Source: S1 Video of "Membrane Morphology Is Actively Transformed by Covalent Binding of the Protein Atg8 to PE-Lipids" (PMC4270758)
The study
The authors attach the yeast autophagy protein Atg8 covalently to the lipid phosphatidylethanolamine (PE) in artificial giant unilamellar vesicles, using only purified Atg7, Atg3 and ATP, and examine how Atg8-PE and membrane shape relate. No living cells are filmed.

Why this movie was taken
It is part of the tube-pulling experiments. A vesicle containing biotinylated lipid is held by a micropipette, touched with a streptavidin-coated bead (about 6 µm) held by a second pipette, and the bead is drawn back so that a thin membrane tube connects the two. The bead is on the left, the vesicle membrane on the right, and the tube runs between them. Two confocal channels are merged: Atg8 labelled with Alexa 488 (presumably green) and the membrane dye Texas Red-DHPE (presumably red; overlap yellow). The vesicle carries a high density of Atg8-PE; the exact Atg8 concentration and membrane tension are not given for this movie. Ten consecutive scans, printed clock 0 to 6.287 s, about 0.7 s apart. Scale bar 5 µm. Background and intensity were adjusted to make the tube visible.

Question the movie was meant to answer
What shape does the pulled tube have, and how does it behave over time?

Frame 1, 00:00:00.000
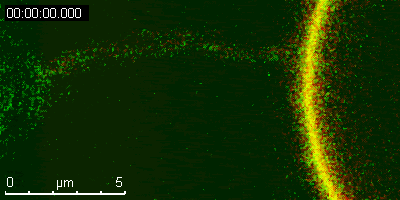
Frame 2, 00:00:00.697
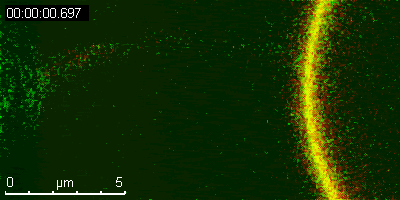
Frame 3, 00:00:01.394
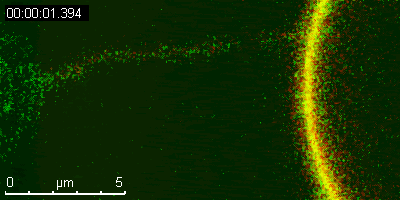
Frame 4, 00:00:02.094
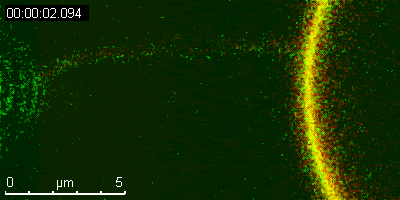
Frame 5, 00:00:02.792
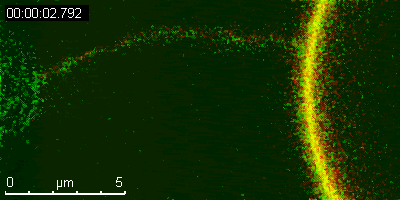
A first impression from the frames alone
A floppy tube stays attached to a vesicle whose rim shows no visible flicker. Seen: the tube bows by up to about 1 µm and keeps changing shape, while the rim stays smooth and in place in all ten scans. Known: for a bare bilayer, one tension sets both the tube holding force (force scales with the square root of bending rigidity times tension) and the size of rim undulations. Inference: if the bows are thermal, the notes' rough force of about 0.02 pN would mean, for a bare membrane, a tension so low that a vesicle of roughly 9 µm radius should flicker visibly. A calm rim beside a slack tube suggests the two are decoupled: the tube needs little axial force although the vesicle is not tensionless. Spontaneous curvature from Atg8-PE on the outer leaflet would do this. The rim may therefore be a tension gauge already present in the movie. Slack tubes are probably the study's main result; the rim comparison is what goes beyond it. Limits: the rim is display-clipped, only part of it is seen, and the micropipette or a stiff coat may suppress flicker.

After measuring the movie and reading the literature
Slack membrane tube on a taut protein-coated vesicle
In one vesicle filmed for ten scans, a thin membrane tube flopped about as if almost nothing were pulling on it while the vesicle edge rippled by only about 10 nanometres, a slack tube on a taut vesicle that the source paper already reports in other words.

First, what could not be tested: there is one vesicle, ten scans, no protein-free movie, and no pressure or force value for this vesicle. The contrast between tube and rim is seen; its cause is not.

A tube drawn from a plain lipid vesicle behaves like a stretched string, because the tension that keeps the vesicle taut also pulls on the tube. The first reader noticed a sagging tube beside a calm rim and proposed that the two are decoupled. The pixels bear out the contrast. The 10 µm tube bows by at least 0.35 µm in 10 of 10 scans. Both colours agree, and the motion is about five times the tracking floor for the longest mode. Read as thermal, it implies an axial force near 0.1-0.2 pN, not the reader's 0.02 pN. Two results speak against so simple a reading: the bow points the same way in 10 of 10 scans, and the modes fall off faster than in a pure string.

The rim's shape varies by 8.5 nm rms, at most about 11 nm, although the rim drifts as a whole over about 95 nm as the bead changes. Of eight simulated movies per condition, none was as quiet at 1 µN/m or below, for stiffnesses of 24 and 400 kT, and all eight were at 3 µN/m for 24 kT. So the vesicle has real tension, provided its membrane is fluid. A bare tube would then pull with at least 2.5 pN. A solid-like coat could also calm a rim, and the paper shows stiff vesicles at its highest density.

Spontaneous curvature from Atg8-PE is the likeliest account (about 65%): the membrane prefers to be tubular, so little pulling is needed. A fixed-length coated tube slackened by bead drift remains possible.

None of this is a new phenomenon. The paper states that plain tubes are always straight, that Atg8-rich tubes fluctuate even at 0.2 mN/m, that such vesicles appear tense while Atg8-poor ones fluctuate visibly, and it invokes spontaneous curvature. Tension was calculated from pipette pressure. At its lowest plotted tension, 0.01 mN/m, the simulation expects about 4 nm of flicker, so a calm rim is what an aspirated vesicle should show. A later IRSp53 study describes floppy tubes at zero force. What remains new is a rough force bound from a single movie.

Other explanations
1. Fixed-length, scaffolded tube slackened by bead drift (about 15%). For: bead signal changes strongly, the bow is one-sided, 2-4% excess contour (partly noise). Against: bow does not follow bead or rim drift (r about -0.3); the paper reports one tube's radius changing reversibly from 70 to 16 nm. Not excluded for this tube.

2. Solid-like coat with shear elasticity calms the rim, so rim does not report tension (about 8%). Not testable here. For: 'non-fluctuating deformations' at the highest density (Fig 2E,F). Against: this rim is circular to about 10 nm and pipette-held.

3. Stiff fluid coat on a nearly tensionless vesicle (about 2%). 0 of 8 simulated movies at κ = 400 kT and 1e-10 N/m, and 0 of 8 at 2000 kT and 1e-8 N/m, were quiet enough.

4. Bare-like membrane at near-zero tension (about 2%). 0 of 8 at 1e-7 N/m; lower tension predicts 125-168 nm (two runs each).

5. Flow or vibration bending a taut tube (about 5%). My drag estimate needs tens of µm/s cross-flow for 0.5 µm sag at 5 pN. A weak steady flow could set the mean bow of an already slack tube.

6. Tracking artefact: rejected by the straightened control and colour agreement.

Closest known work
Nearest: PMC4270758 (opened, source): the same effect, slack tubes at set vesicle tension, with pipette pressure instead of rim flicker and no force value.

Next: PMC4634128 (opened; IRSp53 I-BAR inside vesicles): the pulled tube 'becomes floppy, indicating that the pulling force is zero' at about 5% coverage and low tension; modelled force vanishes at non-zero tension. Differs in protein, leaflet and direct force measurement.

PMC6465328 (opened, passages): flexible spontaneous-curvature nanotubes, none pulled, no Atg8. PMC5576516 (opened): no match for floppy, slack or buckled tubes. The amphiphysin study, source ref 15, is cited for similar stabilization; not opened.

Left as new: only the rim used as a tension gauge and the resulting force bound. No later open Atg8/LC3 tube-mechanics paper surfaced (titles and openings only).

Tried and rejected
Static spectrum without scan timing overstated the tension bound; replaced by line-scan simulations. 'Rim in place' narrowed: about 95 nm rigid shift. Bead drift as driver of the bow not supported. The 0.02 pN estimate replaced by 0.1-0.2 pN. Zero-mean thermal bow rejected (10 of 10 scans one-sided). Pure string scaling not matched. Tube radius from brightness not attempted, display adjusted. Positive control for flicker is synthetic only.

